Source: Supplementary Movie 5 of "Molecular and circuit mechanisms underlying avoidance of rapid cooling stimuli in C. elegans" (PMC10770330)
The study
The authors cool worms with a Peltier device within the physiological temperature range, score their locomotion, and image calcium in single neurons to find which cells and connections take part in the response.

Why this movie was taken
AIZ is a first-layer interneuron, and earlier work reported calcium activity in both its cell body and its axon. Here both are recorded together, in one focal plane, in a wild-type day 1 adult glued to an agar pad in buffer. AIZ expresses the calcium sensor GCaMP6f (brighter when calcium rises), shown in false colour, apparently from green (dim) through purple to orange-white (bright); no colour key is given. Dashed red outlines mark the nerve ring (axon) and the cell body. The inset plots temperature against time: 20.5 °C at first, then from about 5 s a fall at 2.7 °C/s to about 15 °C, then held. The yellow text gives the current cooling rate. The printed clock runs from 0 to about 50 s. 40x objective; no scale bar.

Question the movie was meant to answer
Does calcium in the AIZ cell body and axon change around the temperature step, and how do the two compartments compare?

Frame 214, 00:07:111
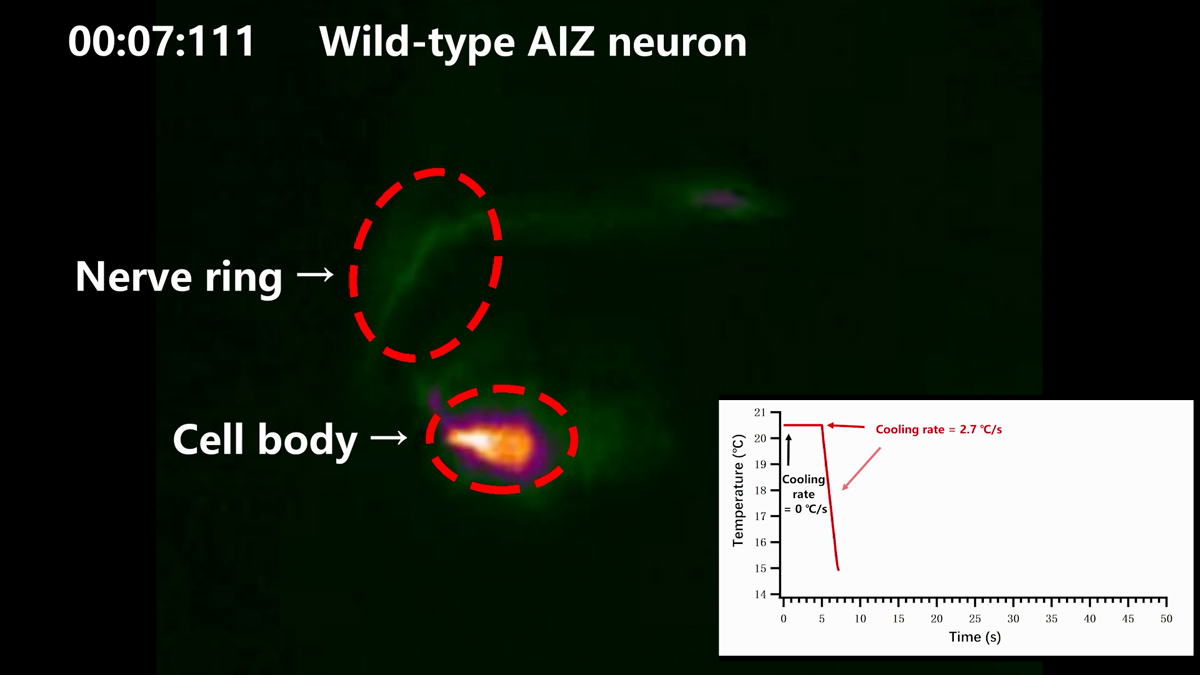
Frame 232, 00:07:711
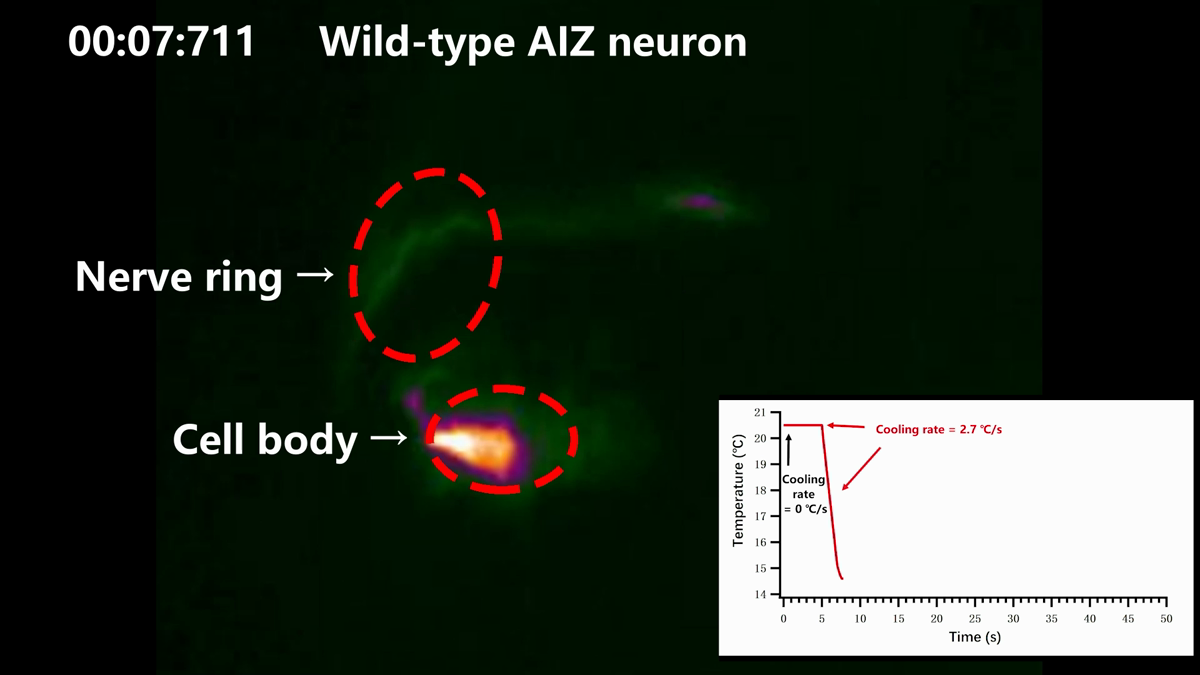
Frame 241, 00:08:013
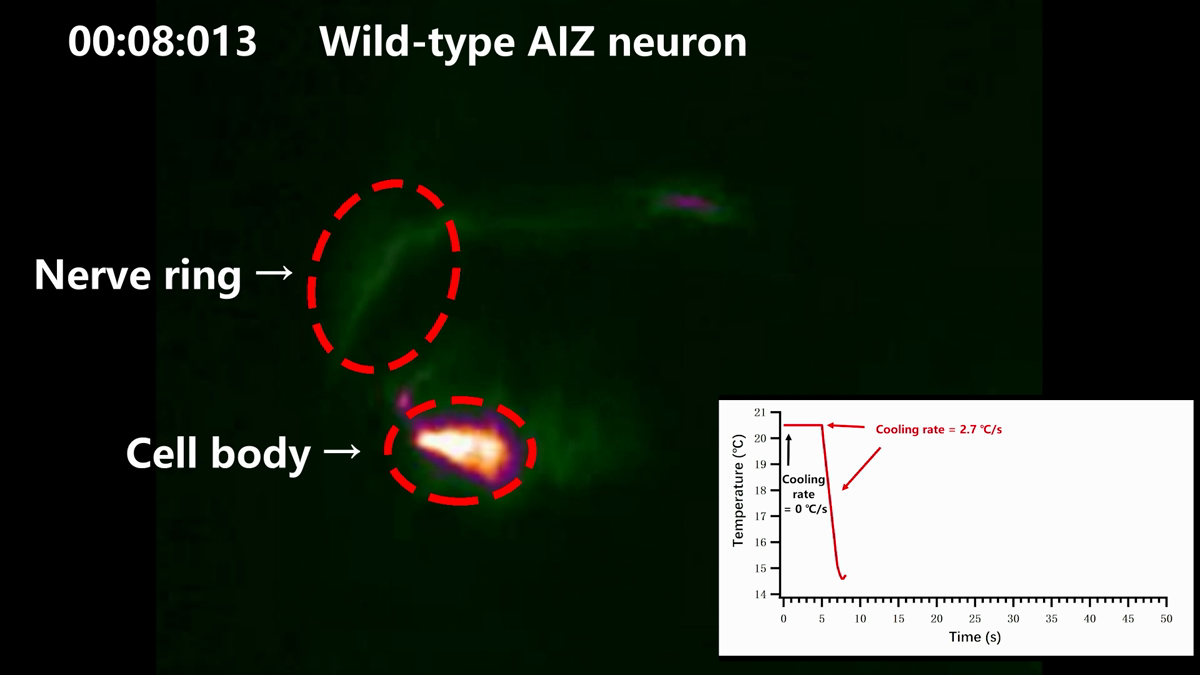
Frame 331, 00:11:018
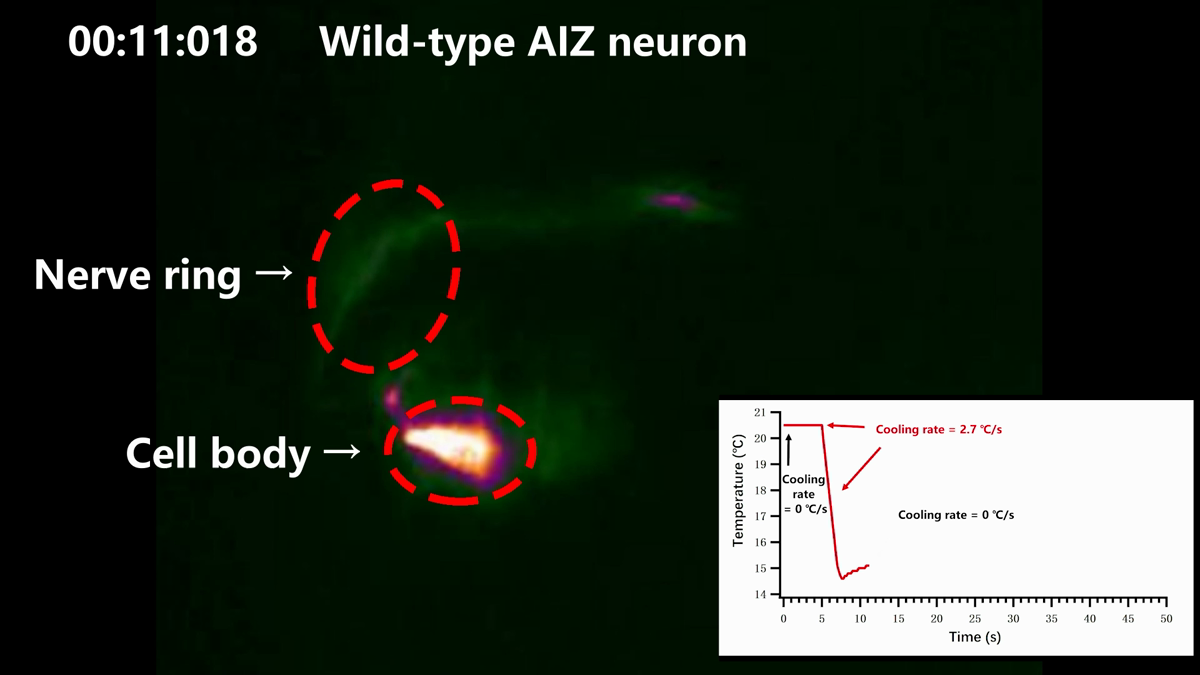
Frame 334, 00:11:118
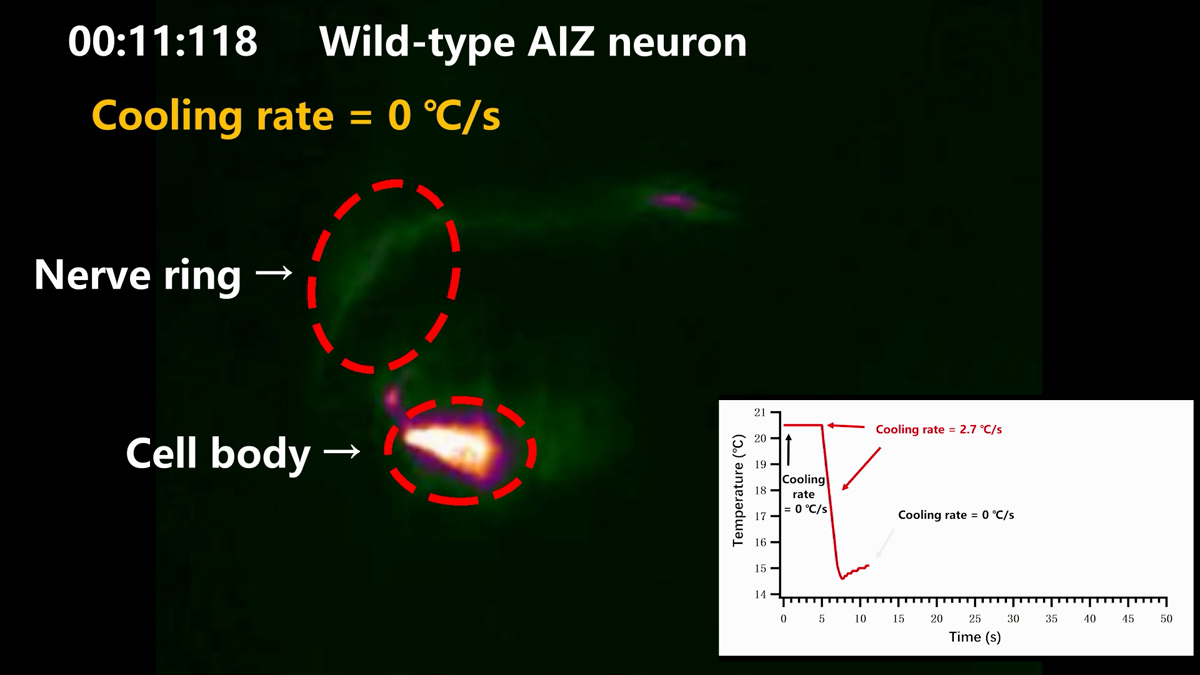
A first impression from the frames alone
AIZ rises during the small temperature rebound, not during the fall. Frames: AIZ stays flat through the whole steep fall (5 to about 7 s). It starts to brighten at about 7.7 s, at the 14.6 °C minimum, peaks at about 9 to 10 s while temperature creeps up to about 15.1 °C, and is already fading when the plateau is reached at about 11 s. The rise therefore overlaps a rewarming of about 0.5 °C more closely than the cooling. Inference: besides delayed drive from cooling, AIZ could be signalling the end of cooling (an off or rebound response as inhibition lifts) or the small overshoot-and-rewarming. Known: thermosensory neurons such as AFD detect very small warming steps, though their threshold depends on cultivation temperature and may lie above 15 °C. Sensor lag and slow synaptic build-up remain the simpler reading.

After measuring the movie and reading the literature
Cooling response lags; rewarming does not drive it
In the one movie of it, the AIZ nerve cell brightens just as the plotted temperature stops falling, with most of the rise done before any meaningful rewarming, so a delayed response to cooling is more likely than a response to rewarming, although a signal of the end of cooling was not tested in this cell.

The test that would decide this, AIZ recorded with ramps of different length, is missing from everything I read. What follows rests on one AIZ movie of one worm.

The timing is real there. After inverting the false colour, the AIZ soma stays within about 1% of baseline at 7.0 and 7.4 s, is 7% up at 7.7 s and 16% up at 8.0 s, and peaks at 26% by about 9.2 s. The summed signal peaks near 9.5 s and is falling by 11 s. The inset minimum is 14.60 °C at 7.70 s.

Rewarming is a poor cause. The first rise falls in the image interval ending at the minimum, and 52-60% of the climb is done with about 0.06 °C of recovery. Sub-second alignment is unsafe, however: the inset is pixel-identical in the AIZ and RIA movies and reused for ASH, the authors call plotted temperatures device settings although Methods describe a probe, and figures start the fall at about 5 or 6 s depending on the panel.

Delayed drive from cooling is favoured. In the one fast ASH movie, ASH brightens at about 7.0-7.4 s, during the fall. ASH inhibition reduces the AIZ response and ASH activation without cooling evokes one. At 1.4 °C/s ASH starts before its ramp ends, and some reversals begin about 1 s into the ramps.

Several results go the other way. ASH leaves baseline about 1 s earlier when the ramp is shorter, as an end-of-cooling signal would. Published ASH averages start near or after the drawn minimum and no earlier than AIZ averages, so I make no claim of an ASH-then-AIZ order. An untracked ASH measure gave onset at 9.7 s. RIA rises only from 7.7-8.7 s, depending on the measure. The slow-cooling ASH movie shows no rise, but the cell fades by about 28%, so it is a weak control. The AIZ soma also starts sliding one image before it brightens and moves about 50 px; focus may shape the trace, although group data show the same response.

What is seen is a lag, already visible in Fig. 3d,e. Its cause in this worm is inferred. The nearest opened paper is the source itself, whose reviewer asked the end-of-change question for ASH. What is left is a small untested possibility that AIZ signals the end of cooling.

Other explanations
1. Rewarming: about 3%. For: the climb and peak overlap it; RIA's summed signal rises wholly after the minimum; ASH responds to heating at 2.5 °C/s (Supp. Fig. 18f). Against: AIZ's first rise is at the minimum; 52-60% of the rise comes with only about 0.06 °C of rewarming; rewarming is about 0.1-0.2 °C/s, far slower than that heating. The slow-ramp movie is only weak evidence against it because the cell fades. Test needed: small warming alone, or no undershoot; not available.
2. End of cooling (off or rebound): about 13%. For: AIZ flat through the fall; Supp. Fig. 1l; published averages start near the end of the fall. Against: Supp. Fig. 1k at 1.4 °C/s and early reversals, but both are ASH or behaviour, not AIZ.
3. Focus or movement as sole cause: about 4%. For: movement starts one image earlier. Against: the group averages and most of the 16 heat-map rows by eye (not counted row by row; some are weak) show the response, and ASH inhibition reduces it.
4. Misaligned temperature curve: a caution about all timing claims, not a source of the rise. Insets start the fall at 5.0 s, many figures at about 6 s, Fig. 1o at about 5 s.

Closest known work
Nearest, opened: PMC10770330 (source). Same: the AIZ time course is plotted and the end-of-change question is raised for ASH. Left as new: only the remark that AIZ's climb overlaps the small rewarming, which the measurements do not support as a cause; end of cooling in AIZ remains an untested question.
PMC7322292 (opened, passages): AFD calcium follows warming and AIY can lag it during 17.5-21 °C oscillations. Same: an interneuron lags thermosensory input. Differs: other neurons, slower ramps, no AIZ recording in the passages read.
PMC5142811 (opened, passages): neuronal responses to noxious heat pulses. Differs: no AIZ or rapid-cooling result in the passages read.
PMC8139836 (search abstract only, not opened): AIY carries temperature and motor-state signals, a lead for the movement that precedes the AIZ rise.

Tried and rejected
First soma crop failed; second clipped the cell top and was widened. Nerve-ring green and blue measures were dropped (red outline, colour ambiguity). Following the growing inset line failed; the final trace was digitised. The untracked ASH measure gave onset 9.7 s and a summed signal with no onset by the 4-SD rule because its baseline drifts; the tracked disk was used instead, with 2-5 s as baseline. The RIA nerve-ring trace had no usable baseline. By the same 4-SD rule the RIA soma starts at 8.0 s (mean) and 8.7 s (sum), later than the 7.7 s read from the raw steps. Relay order from ASH to AIZ was considered as evidence and withdrawn: one worm per cell, and the published averages do not show it.

